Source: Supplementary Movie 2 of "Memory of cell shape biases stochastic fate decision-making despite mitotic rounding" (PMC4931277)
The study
The authors combine live confocal imaging, laser manipulation of cell shape and computer simulation in zebrafish embryos to ask how the shape of V2 neural progenitors, the source of V2a and V2b cells, relates to the fates of their daughter cells.

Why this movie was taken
It is part of the basic description of V2 progenitor shape. It follows one V2 progenitor in the neural tube of a living, tricaine-treated TgBAC(vsx1:GFP) embryo, with no laser irradiation or drug mentioned. GFP, shown here in greyscale, marks V2 cells and their daughters. Imaging in this study was by confocal z-stacks at 25 °C, from about the 14-somite stage (16 h post fertilization). Single panel, dorsal view, apical side on the left. Time interval 5 min; about 22 distinct images, many repeated in the file. No clock or scale bar is visible in the frames checked.

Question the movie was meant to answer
How do the shape and behaviour of a single V2 progenitor change over time, and in what orientation relative to its own axes?

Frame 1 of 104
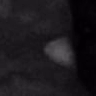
A V2 progenitor sits in the wall of the neural tube, packed among other neuroepithelial cells between the apical side, at the midline, and the basal surface. In zebrafish, such a progenitor typically divides once, and Notch signalling between the sisters separates an excitatory V2a interneuron (low Notch) from an inhibitory V2b interneuron (high Notch). The vsx1 reporter switches on in the progenitor and its GFP is inherited by both daughters, so one signal can follow the mother's shape and then the pair. The movie asks how that shape changes, and along which of the cell's axes. This matters because the mother's geometry could influence how the daughters are placed, how large they are and how much membrane they share for Delta–Notch contact.

At the start the progenitor is a single, undivided cell whose body lies basally. It is broad where it abuts the basal edge of the neural tube and tapers to a blunt tip facing apically, while the tissue around it has little GFP. A thin process may continue to the apical surface, but none is resolved here. The GFP fills the cell fairly evenly and does not report chromosomes; together with the unrounded shape, this suggests interphase, though one frame cannot establish it.

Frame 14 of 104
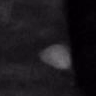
The progenitor remains a single cell whose outline is labile: over roughly 15 minutes (about three imaging intervals) its body became rounder and fuller, then drew out again into an apically pointing taper. No furrow or second cell appeared, so the rounding probably was not mitotic entry, which would normally lead on to division instead of back to a wedge.

The cell body stays against the basal edge while its long axis swings. At first it lay obliquely, turned at 5 minutes by more than half a right angle toward the embryo's length, then came back to about 35° from the apicobasal axis. The cell is still nearly as wide along the embryo as it is long, so the axis is weakly defined. Cortical actomyosin tension, pushing by neighbours and movement of the nucleus could each deform it this way; GFP separates none of these, and a shift of the optical section could exaggerate the change. The cell's GFP rose by about a third while the surrounding tissue stayed equally dim, which fits continued vsx1 reporter accumulation, though focus could contribute. Interphase remains the likelier reading, with the cell's long axis not yet fixed.

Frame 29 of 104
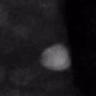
The V2 progenitor loses its apical taper and becomes more compact over about 15 minutes, still as one cell against the basal edge. The tip blunted first and the body filled into an apicobasal oval; within the last interval that oval shortened and widened along the embryo's length, leaving the two axes closer to equal.

The progenitor could be rounding ahead of division, when a stiffening cortex and rising internal pressure typically pull in a neuroepithelial cell's tapered end. Its basal position does not exclude this, because vsx1-expressing progenitors in zebrafish are known to divide away from the apical surface. But this cell has already rounded and relaxed once, no furrow is visible, and its basal side remains flattened, so another interphase fluctuation, driven by its own cortex or by neighbours, fits equally well. GFP is modestly brighter, consistent with continued reporter build-up or with a more compact cell in focus. The long axis is still changing from one interval to the next.

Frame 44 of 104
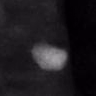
The V2 progenitor extends its cell body toward the apical side without dividing, so the rounding in the last note was another reversible fluctuation, not mitotic entry. Within about 5 minutes it drew out again along the apicobasal axis, by roughly a fifth to a quarter of its length, with a blunt apical taper. It kept that polarity for another interval, then changed in the last one: the apical half filled out and widened along the embryo's length while the basal half kept its width, leaving an oblique, angular body. Over the 15 minutes the cell's midpoint moved apically by about a quarter of a cell length, and the basal margin eased slightly away from the tissue edge.

Cytoplasm, and perhaps the nucleus, is probably being redistributed apically by cortical contraction or squeezing neighbours. The cell's area in the image also grew by about a fifth in the last interval, so a change in optical plane, or a part of the cell coming into view, could add to this. A brighter patch persists in the basal half and may be the nucleus, where free GFP often concentrates, but without a nuclear marker this is a guess. No furrow or second cell is visible. The apicobasal axis is again the longer one, though now tilted.

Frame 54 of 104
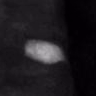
The V2 progenitor shifts its cell body toward the apical side while keeping a narrow basal contact, reversing its starting shape. Over about 10 minutes it first sent a blunt, oblique projection apically while the bulk stayed basal. In the next interval the body filled in behind that projection, and the basal side drew out into a short point reaching toward the tissue edge.

The brightest GFP region moved from the basal half to mid-cell, so the nucleus may be travelling with the cytoplasm. This resembles the apical nuclear migration that precedes division in many neuroepithelia, where actomyosin often supplies the force. Squeezing by neighbours could do the same, and this cell has reversed such moves before. The pointed basal end suggests it remains attached there while under tension.

It is still one cell: the faint internal line has no matching furrow. The body is longer and narrower, its long axis apicobasal with a persistent tilt.

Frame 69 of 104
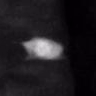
The V2 progenitor holds its more apical position and keeps remodelling its ends, then stretches along the apicobasal axis again, now with fine apical extensions. Within about 5 minutes the broad apical end drew in to a small nub and the body became a dome, but its midpoint barely moved and its basal margin stayed clear of the tissue edge apart from thin points. Over the next two intervals it lengthened into an oval with a thin apical spike, then split its apical end into two points, one continuing as a faint thread toward the midline. It is now about twice as long as it is wide.

The apical shift has therefore lasted about 15 minutes, longer than the earlier fluctuations, but the body has not advanced further, so full migration to the apical surface looks unlikely. In zebrafish spinal cord, progenitors that divide non-apically lose their apical contact before mitosis [PMC5356445]; the thread could be a remnant of that process, though the movie does not show whether it reaches the apical surface. The points could also be active protrusions, or cytoplasm held at attachment sites while the cortex or a neighbour indents the membrane between them.

The mid-cell GFP is brighter and forms a rounder patch, probably the nucleus, although a thicker or better-focused region would look similar. With no furrow and a still angular outline, there is no sign of division yet; the apicobasal axis remains the longer one.

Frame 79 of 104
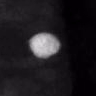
The V2 progenitor has probably entered mitosis: it gives up its angular outline and rounds into a ball with the smoothest contour so far. First it withdrew most of its second apical point but kept the main one, stayed about twice as long as wide, and showed a faint thread trailing from its basal end. Then, within a single 5-minute interval, the main point shrank to a slight corner, the basal side curved, and the apicobasal length shortened as the cell widened along the embryo's length. In other epithelia, mitotic cells round by loosening adhesions, tensing cortical actomyosin and raising internal pressure, which lets them push neighbours aside and make room for a spindle.

The brighter mid-cell patch has given way to a more even, slightly mottled GFP signal. Nuclear envelope breakdown, mixing nuclear and cytoplasmic GFP, would do this, but the evidence is weak: the signal evened out mostly while the cell was still elongated, and it was as even at some earlier times.

The cell rounds in the basal part of the neural tube wall, consistent with non-apical division. It is still about 1.2 times longer apicobasally, so some of its earlier axis persists. A shallow basal-side dent is not a furrow, and earlier reversals mean only division would confirm mitosis.

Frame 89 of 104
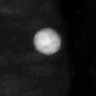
The V2 progenitor completes its rounding and holds it, which strengthens the case for mitosis: earlier roundings relaxed within an interval or so, whereas this one persists. In the first 5 minutes the remaining apical corner retracted while the basal margin stayed near the tissue edge, so the apicobasal length shortened to match the width along the embryo. Because nearly all the shortening came from the apical side, the cell's midpoint moved basally by about a sixth of its diameter. That is opposite to the apical migration seen before division in many neuroepithelia, and fits a progenitor that divides without returning to the apical surface. Over the next interval the cell stayed almost circular and in place. A stiff, evenly tensed cortex would hold this shape against crowding neighbours.

The GFP is brighter at the centre, as expected of a thick sphere. The brightest patch moved from off-centre to mid-cell, perhaps as the spindle and organelles rearranged, but free GFP cannot show chromosomes or a spindle.

With its axes nearly equal in this plane, the cell's outline now gives the spindle little directional information. In other cells, cortical cues or adhesions retained from interphase can orient division of a round cell; whether that happens here is unknown. No furrow is visible yet.

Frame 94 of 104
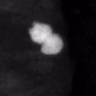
The V2 progenitor divides, confirming that the sustained rounding was mitotic. Within one 5-minute interval the sphere becomes two rounded lobes joined at a waist, so anaphase and most furrow ingression fell between images. An actomyosin ring probably pinched the waist; GFP still looks continuous across it, but blur or overlapping daughters could hide a completed cut.

The daughters separate obliquely, about midway between the apicobasal axis and the embryo's length, one lying more apically and the other near the basal edge. Division away from the apical surface is now seen directly. The obliqueness could reflect the tilted interphase axis, though the round mother's outline gave no such cue.

The daughters look similar in area. The apical one is brighter, which need not mean unequal GFP inheritance, since depth and focus differ. Its apical margin bears small knobs, probably blebs, which in other dividing cells release cortical pressure at the poles; new protrusions are an alternative. Neither daughter's V2a or V2b fate can be read here.

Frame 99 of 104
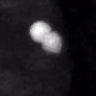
The sister cells settle after division and begin to behave differently. Within one 5-minute interval, the apical daughter lost its marginal knobs and became a smooth, compact sphere. That transience favours blebs over new protrusions, with the cortex probably retracting them as it regained even tension. The basal daughter instead became angular, drawing out a blunt corner along the basal edge, with a faint fringe beside it. It may be respreading and re-adhering there as mitotic tension falls, or neighbours may be moulding it.

The pair keeps its oblique arrangement and stays pressed together, a contact that could support Delta–Notch signalling. A clearer step in GFP brightness across the junction would fit a cytoplasmic bridge now narrow or closed, since free GFP should otherwise mix, but differences in depth could also produce it. The bright patch within the basal daughter may be a reforming nucleus. The apical daughter brightened further while its area in the image hardly changed, so focus or depth is a likelier cause than shrinkage, although compaction along the unseen depth axis is possible. Neither this nor the shape difference identifies V2a or V2b fate.

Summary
A V2 progenitor in the zebrafish neural tube keeps changing shape, rounds fully, then divides into two contacting sisters. Times are approximate, from 5-min intervals. From 0 to about 30 min the cell lay against the basal edge, alternating between wedge, oval and rounder forms. From 30 to 55 min its midpoint moved apically by almost half a cell length and it stretched, staying there until about 70 min, when it was twice as long as wide with fine apical extensions. Cortical actomyosin, neighbours and nuclear movement could each drive these changes; cytoplasmic GFP cannot separate them. At about 80 min it gave up its angular outline, and from about 85 to 90 min it was a nearly perfect sphere, having moved back basally as its apical end retracted. By about 95 min it had split obliquely, near the basal edge. By about 100 min the apical sister was smooth and round, while the basal sister was angular and possibly respreading. GFP above background rose more than threefold up to mitosis while surrounding tissue stayed dim, consistent with vsx1 reporter accumulation. From about 70 to 90 min the cell's total signal in the image levelled off, so the later brightening mostly reflects rounding. In zebrafish, Notch signalling between such sisters separates V2a from V2b; no fate was visible here.

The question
Partly answered. The progenitor's shape is dynamic: a basal wedge (frame 1), a compact body (29), an apically shifted body (54), an apicobasally elongated cell (69), then a mitotic sphere (89). Its interphase long axis was weakly defined and oblique at first; from about 35 min it stayed within about 25° of apicobasal. The sisters then separated at roughly 50–55° to the apicobasal axis in this plane (94, 99), tilted in the same direction as the last elongated shape but turned about 30° further, so division followed neither the cell's long axis nor either tissue axis exactly. The movie describes one cell in two dimensions. It cannot show dorsoventral shape, spindle orientation, a causal link between shape and division axis, or the daughters' fates.

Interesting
1. The progenitor partly rounded and relaxed twice, at about 10 and 30 min, before its sustained rounding. This could reflect pulsed cortical contraction or jostling by neighbours. I am fairly sure of the shape changes, less of the cause. Test: image myosin and nuclear reporters with all membranes labelled, in 3D, then inhibit myosin mosaically.

2. The cell moved apically, then rounded back basally and divided near the basal edge. In zebrafish spinal cord, non-apical progenitors lose apical contact before mitosis [PMC5356445], so the fine apical thread seen at about 70 min might be a last remnant of such a contact. The displacement is clear, detachment is a guess. Test: label apical junctions and membrane in single V2 progenitors.

3. The division axis was oblique although the mother was round in this plane. Cortical cues retained from the tilted interphase cell might orient the spindle, as in some other cells, but spindle rotation, neighbour contacts or chance are equally possible. Confidence is low from one cell. Test: track spindle and 3D shape in many progenitors, and perturb LGN/NuMA.

4. The sisters differed within about 5 min of division: the apical one lost probable blebs and stayed spherical, while the basal one became angular. Basal contact may speed respreading, and could alter the membrane shared for Notch signalling. The shape difference is clear, its meaning speculative. Test: membrane and Notch reporters, followed until vsx1 separates the fates.

